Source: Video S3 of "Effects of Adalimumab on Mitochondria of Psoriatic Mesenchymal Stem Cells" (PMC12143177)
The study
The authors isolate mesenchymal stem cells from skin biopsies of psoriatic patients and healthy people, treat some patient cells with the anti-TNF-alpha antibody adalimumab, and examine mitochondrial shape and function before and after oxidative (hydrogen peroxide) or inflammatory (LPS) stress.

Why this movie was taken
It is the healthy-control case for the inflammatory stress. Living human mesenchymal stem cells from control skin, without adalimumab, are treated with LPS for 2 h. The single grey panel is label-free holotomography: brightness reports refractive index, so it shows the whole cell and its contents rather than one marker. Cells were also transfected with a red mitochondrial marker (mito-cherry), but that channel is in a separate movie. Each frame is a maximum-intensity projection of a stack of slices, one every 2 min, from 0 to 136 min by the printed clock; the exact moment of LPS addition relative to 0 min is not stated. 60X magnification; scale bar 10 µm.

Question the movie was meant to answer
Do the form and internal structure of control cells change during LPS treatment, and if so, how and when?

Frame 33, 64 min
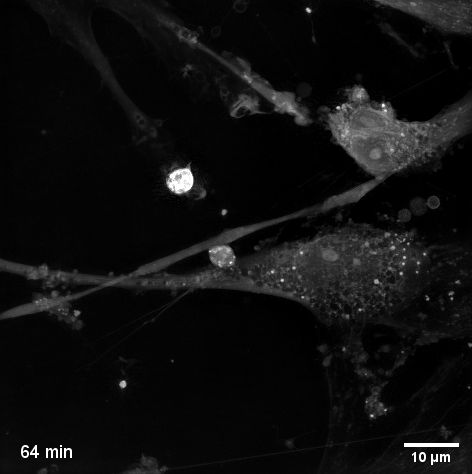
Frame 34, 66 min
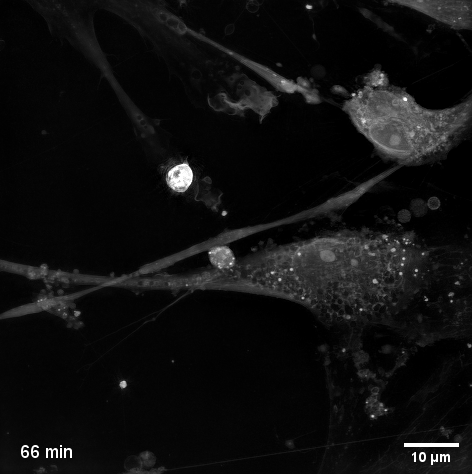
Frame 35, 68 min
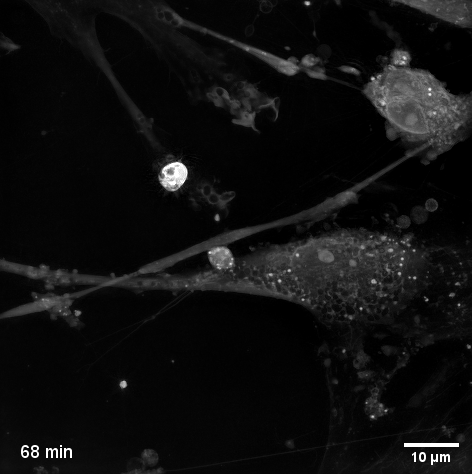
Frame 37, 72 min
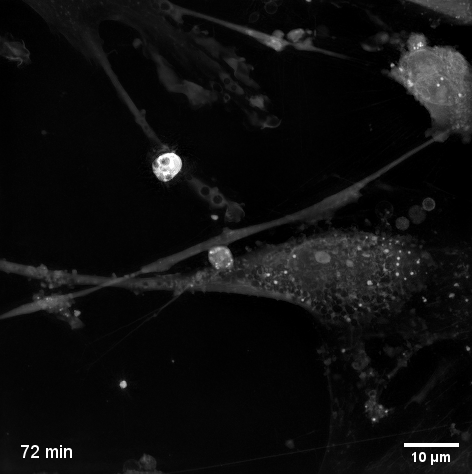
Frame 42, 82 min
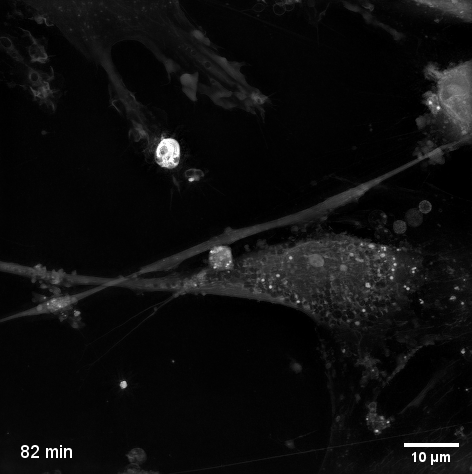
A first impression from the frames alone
A crawling arm picks up two stationary objects and carries them inward at different rates. The dense body and granule stay almost fixed for an hour. The body moves once the arm's sheet reaches it (62–64 min), and the granule joins later as the tip passes. While the tip extends past the body, the body moves back. It later travels about 12 µm while the granule moves about 7 µm, then both move together as the arm shortens. Opposite motion of tip and cargo fits rearward actin flow with adhesion (established for beads on lamellipodia); the unequal travel suggests different coupling, size-dependent drag or position in a flow gradient (inference). Clearing dead material by surface transport without visible engulfment would be a useful stromal cell behaviour.

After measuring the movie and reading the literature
Stromal cell arm hauls stationary debris inward
In one movie, a crawling arm of a skin stromal cell touches two particles that had lain still for an hour, one after the other, and each then travels toward the cell body, at times while the arm's tip moves outward or stands still.

What cannot be tested comes first: there is no actin label, z-stack, inhibitor or untreated movie, and this is one arm of one cell. So the motion is shown; its cause, any engulfment, the identity of the debris and any effect of LPS are not.

The observation holds for 2 of 2 contacted objects. A dense body about 5 µm wide and a small granule lie still to about 0.15 µm from frame 11 to 31, after correction with an untouched granule. A thin spike and then the arm's sheet reach the body; it moves 1.5 µm, then 3.6 µm in the next 2 min. The granule stays until the tip touches it at 66 min, shifts outward first, and goes inward from 72-74 min. Contact thus starts each movement separately.

Is it more than an arm shortening? At three stages, yes. At 62-64 min the body gains about 3.7 µm on a vacuole in the arm's neck. At 104-112 min the distal end stands still while body and granule go 5.7 and 3.8 µm inward. At 108-120 min the body travels about 12.7 µm while the cell's edge shifts about 2 µm. At other stages, no. From 64 to 74 min the body keeps a constant distance from the neck vacuole although the tip grows outward, so neck retraction and rearward flow cannot be told apart there. An earlier track of mine that suggested otherwise followed the wrong feature. From 112 min everything moves together.

The different rates are real but reverse: body 10.7 against granule 6.2 µm at 92-108 min, body 1.7 against granule 6.8 µm at 78-84 min, when the tip collapses. A size effect is therefore not supported.

The best reading is adhesion to the protrusion and inward transport with the arm's rearward-moving material, mixed with extension and retraction (about 70%); shortening alone about 20%. Speeds are at or below the low end for beads on 3T3 lamellipodia.

It was not seen in the 4 other holotomography movies opened; in Video S7 a body moves near cells but without a visible pick-up. The paper's full text and Figure 2 do not discuss it; Figure 2a merely shows the body present at 0 min and gone at 136 min.

The nearest known result is fibroblasts collecting dish-bound particles with protrusions and lamellipodia (PMC10937934); bead transport (PMC5299216) and engulfment by stromal cells (PMC10349065) cover the rest. What is new is only a well-resolved case with natural debris.

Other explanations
1. Arm shortening/neck retraction alone: FOR, constant body-vacuole distance at 33-38, common motion at 57-61, granule run at 40-43 with tip collapse. AGAINST, body gains about 3.7 µm on the neck at 32-33, static distal end at 53-57, and the body approaches the cell edge by about 10 µm at 55-61. About 20% as the whole account.
2. Body is a live cell moving itself: AGAINST, still for an hour, starts at contact, and the granule behaves alike. FOR, cell-fragment size with internal dark spots and a small spike. About 5%.
3. Drift, flow or focus artefact: AGAINST, reference granule still and each start tied to contact. Below 1%.
4. Internalised cargo (phagocytosis or macropinocytosis): compatible with the main reading, about 15% at some stage. FOR, ruffles and ring vacuoles at the tip; AGAINST, no cup seen, body wider than the neck. Needs z.
5. Size- or coupling-dependent speed: n = 1 per size and the order reverses; about 10% that it contributes.
6. LPS-induced: not testable.

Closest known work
NEAREST, PMC10937934 (opened, passages): mouse embryonic fibroblasts find particles on the dish with protrusions, form lamellipodia, take them in and carry them to around the nucleus. Same: reach, touch, collect inward. Differs: microdiamonds/latex, uptake shown, 15 min frames.
PMC5299216 (opened, passages): 1 µm beads on 3T3 lamellipodia move rearward, 46.6 ± 23.3 nm/s, driven by actin; says surface-bound objects are carried toward the nucleus. Differs: trapped coated beads with inhibitors.
PMC10349065 (opened, passages): marrow stromal cells, mouse and human, engulf end-stage neutrophils, with videos. Differs: proven engulfment, no tracking along an arm.
PMC2518865 (abstract only): virus particles move along protrusions.
PMC7612538: word search only, no match.
LEFT AS NEW: only the case itself, natural debris about 5 µm wide on a human skin stromal cell's arm, with two cargoes followed at 2 min.

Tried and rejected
Drift (reference still); continuous rolling (orientation held at 41-50); a fixed size-dependent rate (order reverses); shortening as sole cause (32-33, 53-57, 55-61). Withdrawn: my earlier statement that the gap to the neck vacuole shrinks steadily in 33-36; retracked, it is constant. Video S7 as a clean repeat: no pick-up seen and the cells move. Failed and unused: automatic notch tracking, tip tracking after frame 47. The second arm was not tested for pick-up.

